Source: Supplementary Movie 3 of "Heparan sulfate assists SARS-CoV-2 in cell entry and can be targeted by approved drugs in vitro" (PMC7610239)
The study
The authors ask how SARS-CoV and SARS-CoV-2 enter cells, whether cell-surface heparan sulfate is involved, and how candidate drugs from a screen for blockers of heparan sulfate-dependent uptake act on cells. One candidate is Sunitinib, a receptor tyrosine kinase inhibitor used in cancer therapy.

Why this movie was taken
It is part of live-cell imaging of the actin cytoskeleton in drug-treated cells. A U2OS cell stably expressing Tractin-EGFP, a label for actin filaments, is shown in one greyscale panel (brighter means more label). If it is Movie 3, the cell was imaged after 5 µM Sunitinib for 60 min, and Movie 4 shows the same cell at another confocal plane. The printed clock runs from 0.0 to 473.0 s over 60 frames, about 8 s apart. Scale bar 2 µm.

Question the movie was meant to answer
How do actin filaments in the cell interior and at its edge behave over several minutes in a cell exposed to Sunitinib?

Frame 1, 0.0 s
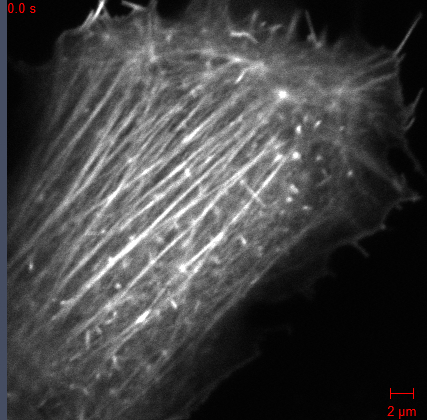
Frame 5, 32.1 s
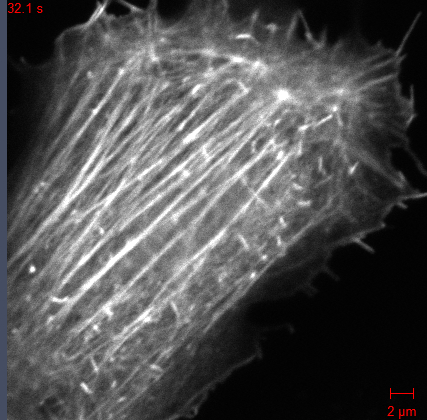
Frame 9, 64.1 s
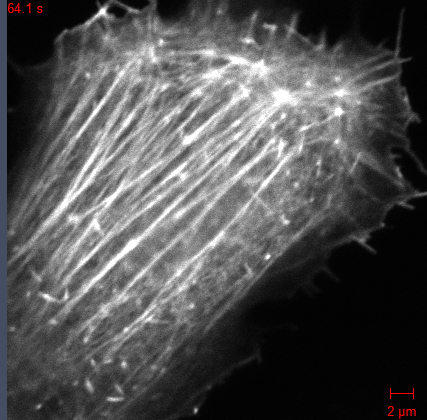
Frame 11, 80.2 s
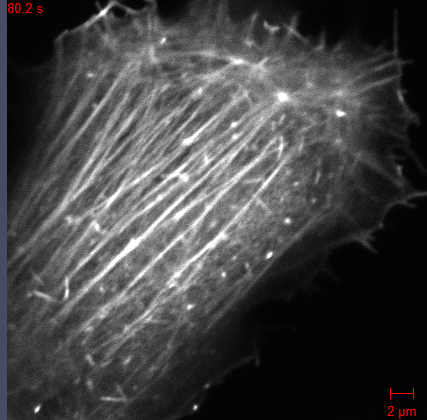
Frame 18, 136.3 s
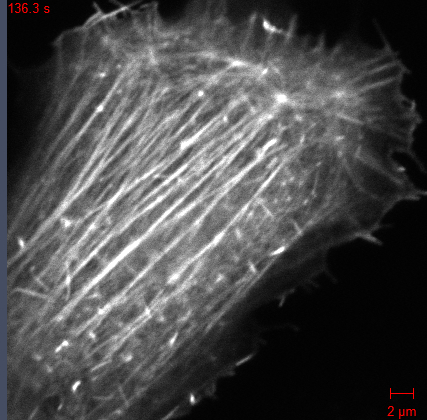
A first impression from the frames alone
One stretch of a single stress fibre repeatedly produces side structures. The notes treat these as separate events, but allowing for the slow inward drift they appear to sit on one site. A thick club-ended segment is present from 0 to about 144 s, short bars cross it at about 265-305 s, a hook forms at 312-344 s, a star-like body at 361-400 s and a small side spur at 441-457 s. The thickened segment shifts by a fraction of a micron in the same direction as the arc and focus, so the site seems to belong to the fibre rather than to a fixed spot on the substrate. Inference: a lasting local feature (a nucleator, a damaged or strained zone, or a branch junction) could keep seeding short bundles. Strained stress-fibre sites are known to recruit repair proteins such as zyxin in other cells. Chance overlap with rods at another depth is the main alternative.

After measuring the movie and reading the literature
Fibre hotspot fits chance among many actin rods
In one Sunitinib-treated cell, a thickened stretch of an actin cable is met by several side structures in turn, but this is no more than expected at the busiest of 53 similar thick spots, and the two structures that could be followed appeared beside the stretch before reaching it.

First, what went against a special site. The claim needs more side structures here than elsewhere, and structures that start here. The first failed once the choice of site was allowed for. The second is met by 1 of 6 side structures. A third need, a molecular marker or z-stack, cannot be run on this movie.

The cell carries long stress fibres and, across them, many short transient actin rods. One central fibre has a thickened stretch that can be followed through all 60 frames, and the club, bars, hook, star and spur named by the first reader are there at about the stated times. They spread over about 2 um. The bright part creeps about 0.7 um along the fibre after drift correction, so it is not a fixed spot on the glass.

Of 6 side structures, 2 can be followed inward. The hook is first bright at its far part, with a dim gap to the fibre, and then closes on it. The spur appears near the neighbouring fibre's tip and reaches the stretch a few frames later. One bar starts against the stretch; three are undecided.

I then counted rod births, with a detector that picks up the hook, spur and knob but scores the star's arm low. Within 12 px of the thick stretch there are 3 to 4 births, against 1.35 to 3.44 expected from a local shuffle. The uncorrected p runs from 0.49 to 0.03, the strictest threshold being lowest. With 53 thick spots to choose from, p is 0.94 to 1.0. Earlier counts put the site in the top 4-5% at some settings and unremarkable at others. Over 102 traceable rods, births do not favour fibres and rods do not move onto them overall. Repeat births close together exceed chance at one of four thresholds.

Strain repair fits poorly, since published sites thin and lengthen and this one is thick. Overlap in depth stays open.

The source paper reports the new filaments, marks perpendicular ones and prints this cell in Fig. 4e. The same detector finds far fewer events in Movie 4 and untreated Movie 1, but intermediate rates in Movies 5 and 6, which have no Sunitinib, so I do not claim drug specificity from the counts.

My conclusion, inferred at about 75%, is that common rods met a thick fibre stretch by chance. It concerns one site in one cell; cause and contact are untested.

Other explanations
1. Lasting local seed (nucleator or branch junction), about 0.12. For: persistent segment, 1 of 6 side structures emerging against it, uncorrected excess at the strictest threshold. Against: 2 of 6 appear away from it; corrected counts ordinary. Needs formin or Arp2/3 markers, not available.
2. Strained or damaged stretch, about 0.03. For: local site on a stress fibre. Against: published strain sites thin and lengthen over 2-5 um within a minute (PMC3749209); this segment is thickened and no thinning phase was seen. No zyxin channel.
3. Optical overlap of rods at another depth, about 0.10 as the sole account; it is also compatible with the chosen explanation. For: single plane, no z-stack. Against: the segment brightens as the spur arrives, but overlapping light would do this too.

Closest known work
Nearest: PMC7610239 (opened), the same cell; it reports the new filaments and their perpendicular direction. Left over is only the history of this one site, which does not beat chance.
PMC3749209 (opened): fibre strain sites; local, but actin thins there.
PMC11118565 (opened): zyxin/VASP nucleation restores damaged fibre cores; no transverse rods in passages read.
PMC5070803 (opened): DAAM1 nodes seed asters that merge into bundles after latrunculin washout; similar seeding and merging, different drug.
PMC5316839 (opened): Arp2/3-dependent actin stars and asters in HeLa; resembles the star shape only.
PMC7877910 (opened): transient cortical actin bundles in U2OS from myosin pulses, and fusing arcs; no drug-induced transverse rods in passages read.
PMC4714978 (search result only): lateral fusion of arcs.

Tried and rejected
An off-axis map without the time median removed was dominated by the fibres. The first cross-movie run ended in a memory error and was redone. Joining split detections in time and space gave no excess at the site (0-1 births within 12 px, p 0.53-1.0; pairs p 0.18-0.74) but chained 124-251 events into 31-51, so it merges too much and is not relied on. Site brightness (1.51-1.72) did not stand out clearly from two other thick spots. Movement of rods onto fibres in general was tested and not found.

